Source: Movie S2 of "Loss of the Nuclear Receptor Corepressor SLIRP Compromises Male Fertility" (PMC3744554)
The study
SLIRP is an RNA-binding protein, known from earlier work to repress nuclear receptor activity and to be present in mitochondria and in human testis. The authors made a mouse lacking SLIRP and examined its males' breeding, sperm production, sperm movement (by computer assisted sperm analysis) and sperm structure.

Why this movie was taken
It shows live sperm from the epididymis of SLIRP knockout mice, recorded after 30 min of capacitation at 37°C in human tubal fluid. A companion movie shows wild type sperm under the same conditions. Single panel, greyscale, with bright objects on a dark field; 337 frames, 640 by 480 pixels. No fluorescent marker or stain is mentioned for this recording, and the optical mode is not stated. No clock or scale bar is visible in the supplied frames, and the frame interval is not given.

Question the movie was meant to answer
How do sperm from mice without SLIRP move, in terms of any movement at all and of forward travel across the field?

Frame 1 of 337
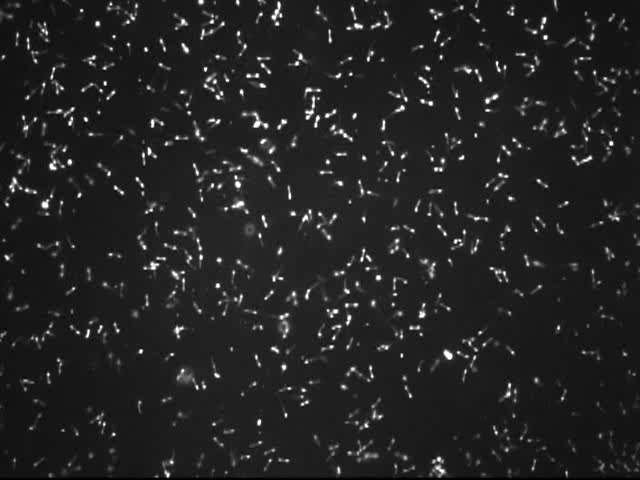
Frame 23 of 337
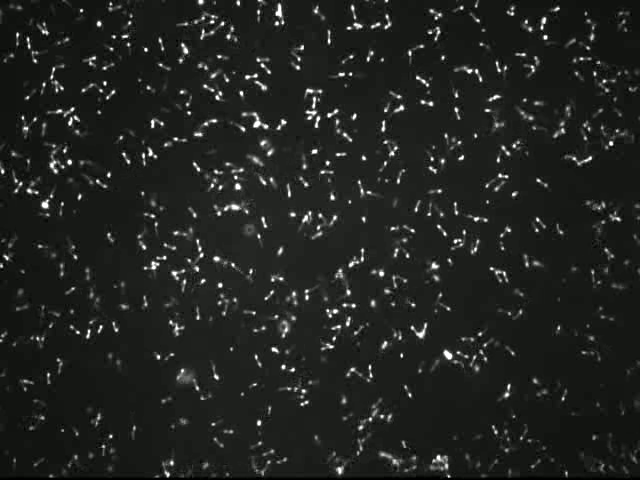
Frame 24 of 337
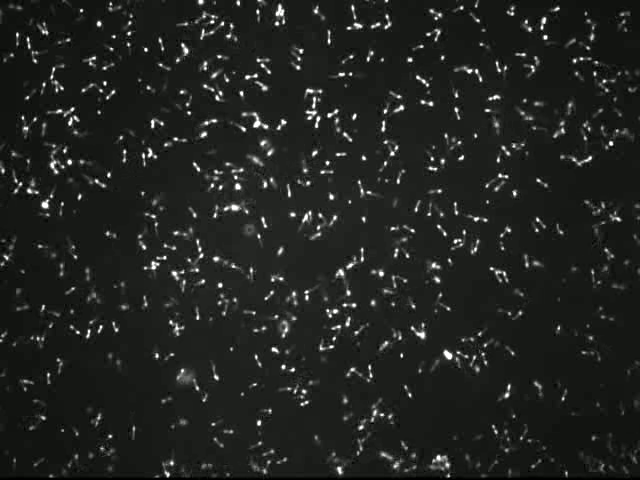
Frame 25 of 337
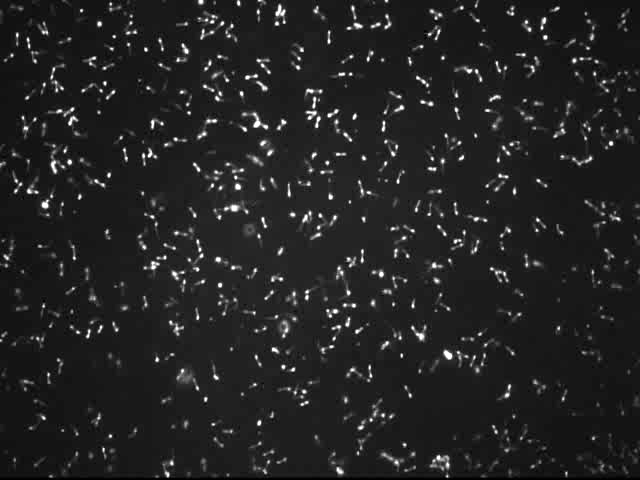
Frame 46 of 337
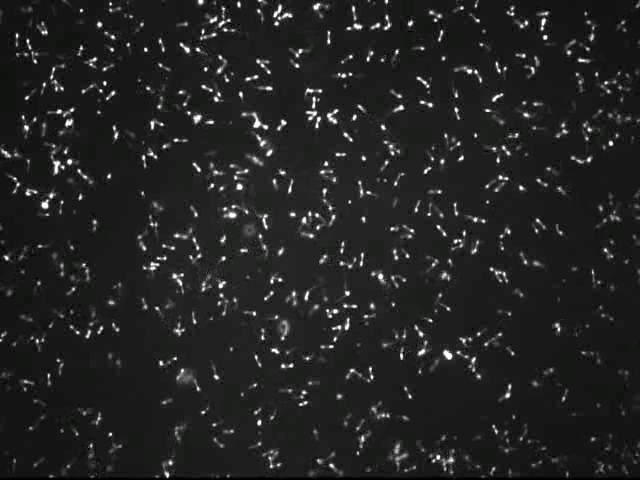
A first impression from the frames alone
Many knockout sperm carry a second bright spot about one rod length from the first, suggesting a persistent feature near the far end of the midpiece. Seen: many cells are dumbbells with two compact bright ends and a dimmer shaft. The spacing looks similar from cell to cell and over time. The summary measurement found elongated forms in about 55% of still knockout objects against about 29% in the wild-type movie. Known: the midpiece meets the principal piece at the annulus. A cytoplasmic droplet can sit there in mouse epididymal sperm, and annulus defects in other mutants cause a sharp bend there. Inference: the second spot could be a retained droplet, a hairpin bend, or swollen or disordered terminal midpiece, any of which would make propulsion less efficient without stopping dynein. This would place the motility problem in structure as well as, or instead of, ATP supply. Focus and illumination differences between the two recordings remain a real alternative.

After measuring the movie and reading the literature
Some SLIRP knockout sperm swim head last
In one movie each, resting sperm lacking SLIRP had a second bright spot in 96 of 208 rod-shaped cells against 21 of 96 normal ones, and 14 of 77 forward-moving knockout tracks against 0 of 50 normal ones travelled with the brighter end behind, although a second method gave a weaker difference and no bend was seen directly.

First, what could not be tested: the fold itself is not resolved, there is no scale bar, and each genotype has one movie. The link between two-spot cells and backward cells was tested and came out against: the brighter spot leads in 10 of 13 two-spot knockout swimmers.

A mouse sperm that folds at the annulus, the ring joining midpiece to principal piece, becomes a short rod with the head at one end and the bend at the other, and can swim bend-first. The first reader saw two-ended rods in the SLIRP knockout and proposed a droplet, a bend or a swollen midpiece. I asked whether the rods are real, whether they belong to the knockout, and which end leads.

The rods are real. Among still, isolated, elongated cells, 96 of 208 knockout cells had two spots about 8 px apart, against 21 of 96 in wild type. The contrast held in sharp, bright cells, 46% against 12.5%, but nearly vanished in the right third and bottom of the field. Among progressive tracks there was no excess: 13 of 77 against 10 of 50. So the feature does not mark swimming knockout cells, and focus or posture of resting cells remains a live rival.

Travel direction was more informative. The brighter end, taken as the head, led in all 50 wild-type progressive tracks and clearly trailed in 14 of 77 knockout tracks. Raw frames show one such cell with its bright spot behind a waving shaft from frame 3 to 24, and a second case. A looser measurement gave 21 of 188 against 8 of 158 (p=0.051), with p from 0.028 to 0.34 by cut-off, and some calls are blurred objects. Bright-end-last travel is therefore seen in this movie; its enrichment is probable, its rate unknown. Such tracks were nearly as fast as forward ones, so they do not account for poor progression.

The source paper shows a bare gap between mitochondrial sheath and annulus in knockout sperm; I found no mention there of bent tails, droplets or backward swimming. A bare junction accompanies hairpins in Ttc6 mutants, and hairpins with droplets swim backward in Odf4 mutants. By analogy I favour a bend in a minority of cells (0.45), cause untested. Another Slirp knockout had normal litters. What is new is only the SLIRP case. Blinded high-magnification imaging of live sperm from several animals would settle it.

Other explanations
1. Recording or posture difference (0.25): KO cells lie flat while WT still cells tilt or beat. For: excess confined to still cells, absent in the right and bottom of the field; WT slightly wider (5.26 vs 4.93 px); single unblinded movies. Against: contrast persists in the sharp bright subset; posture does not explain bright-end-last travel.

2. Retained droplet on a straight tail (0.15). For: compact second spot; if the droplet outshines the head, a forward swimmer would look bright-end-last. Against: in the trailing-bright montage the leading end shows no distinct head spot. No marker, so not excluded.

3. Chance contacts in the denser KO field (0.05). For: more KO objects per frame; some tiles are contacts. Against: isolation filter, linking shaft, preferred distance. No randomised-position null was run.

4. Swollen or disordered distal mitochondrial sheath without a bend (0.05). For: KO mitochondria look abnormal by EM. Against: EM change is far below one pixel; does not explain direction.

Remaining 0.05: unlisted. Repeats: one near-duplicate frame per movie; KO keyframe pulse every 12 frames. Saturated pixels are 0.31% KO, 0.17% WT, so brightness is not perfectly matched.

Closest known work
Nearest, PMC10453820 (opened, passages): Ttc6 knockout mouse; subfertile, unsheathed flagellum at the midpiece/principal-piece junction, hairpin sperm, circular swimming. Same: EM gap and subfertility. Differs: gene; hairpin shown directly.
PMC9941515 (opened, passages): Odf4 knockout; hairpin with large droplet, backward progression; hairpins 92% vs 6% in controls after copulation. Same: backward swimming. Differs: annulus normal, nearly all cells affected, infertile.
PMC7827751 (opened, passages): Cabs1 knockout; annulus absent or thin, tail bent at the junction, subfertile. Differs: gene; no backward swimming in the passages returned.
PMC4527767 (opened, passages): another Slirp knockout with normal litter sizes, contradicting the source; no sperm shape in the passages.
PMC11472161 (opened, passages): Slirp and mitochondrial translation; no sperm shape in the passages.
PMC5095606 (Slc22a14), PMC11094962 (Tex44), PMC10319328 (Cfap52): abstracts in search results only.
Left as new: only bright-end-last travel and extra two-spot resting cells in Slirp knockout sperm, from one movie.

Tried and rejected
Two-spot form as a knockout marker in swimmers: rejected (13/77 vs 10/50; mean profiles nearly equal).
Two-spot cells progress less because of the knockout: not supported; WT shows a similar gap.
Two-spot cells as the backward class: not supported; brighter spot leads in 10/13 KO.
Backward travel as the reason for poor progression: not supported; speed 1.31 vs 1.40 px/frame, though the second method gave 0.93 vs 1.08.
Tail light beyond the second spot as a hairpin test: not decisive.
Even distribution over the field: fails on the right and at the bottom.
A check returned nothing and was rerun in parts. Some automatic backward tracks in both movies are round or blurred; tracks may split one cell. A search for human SLIRP variants in asthenozoospermia gave only the source paper for SLIRP.

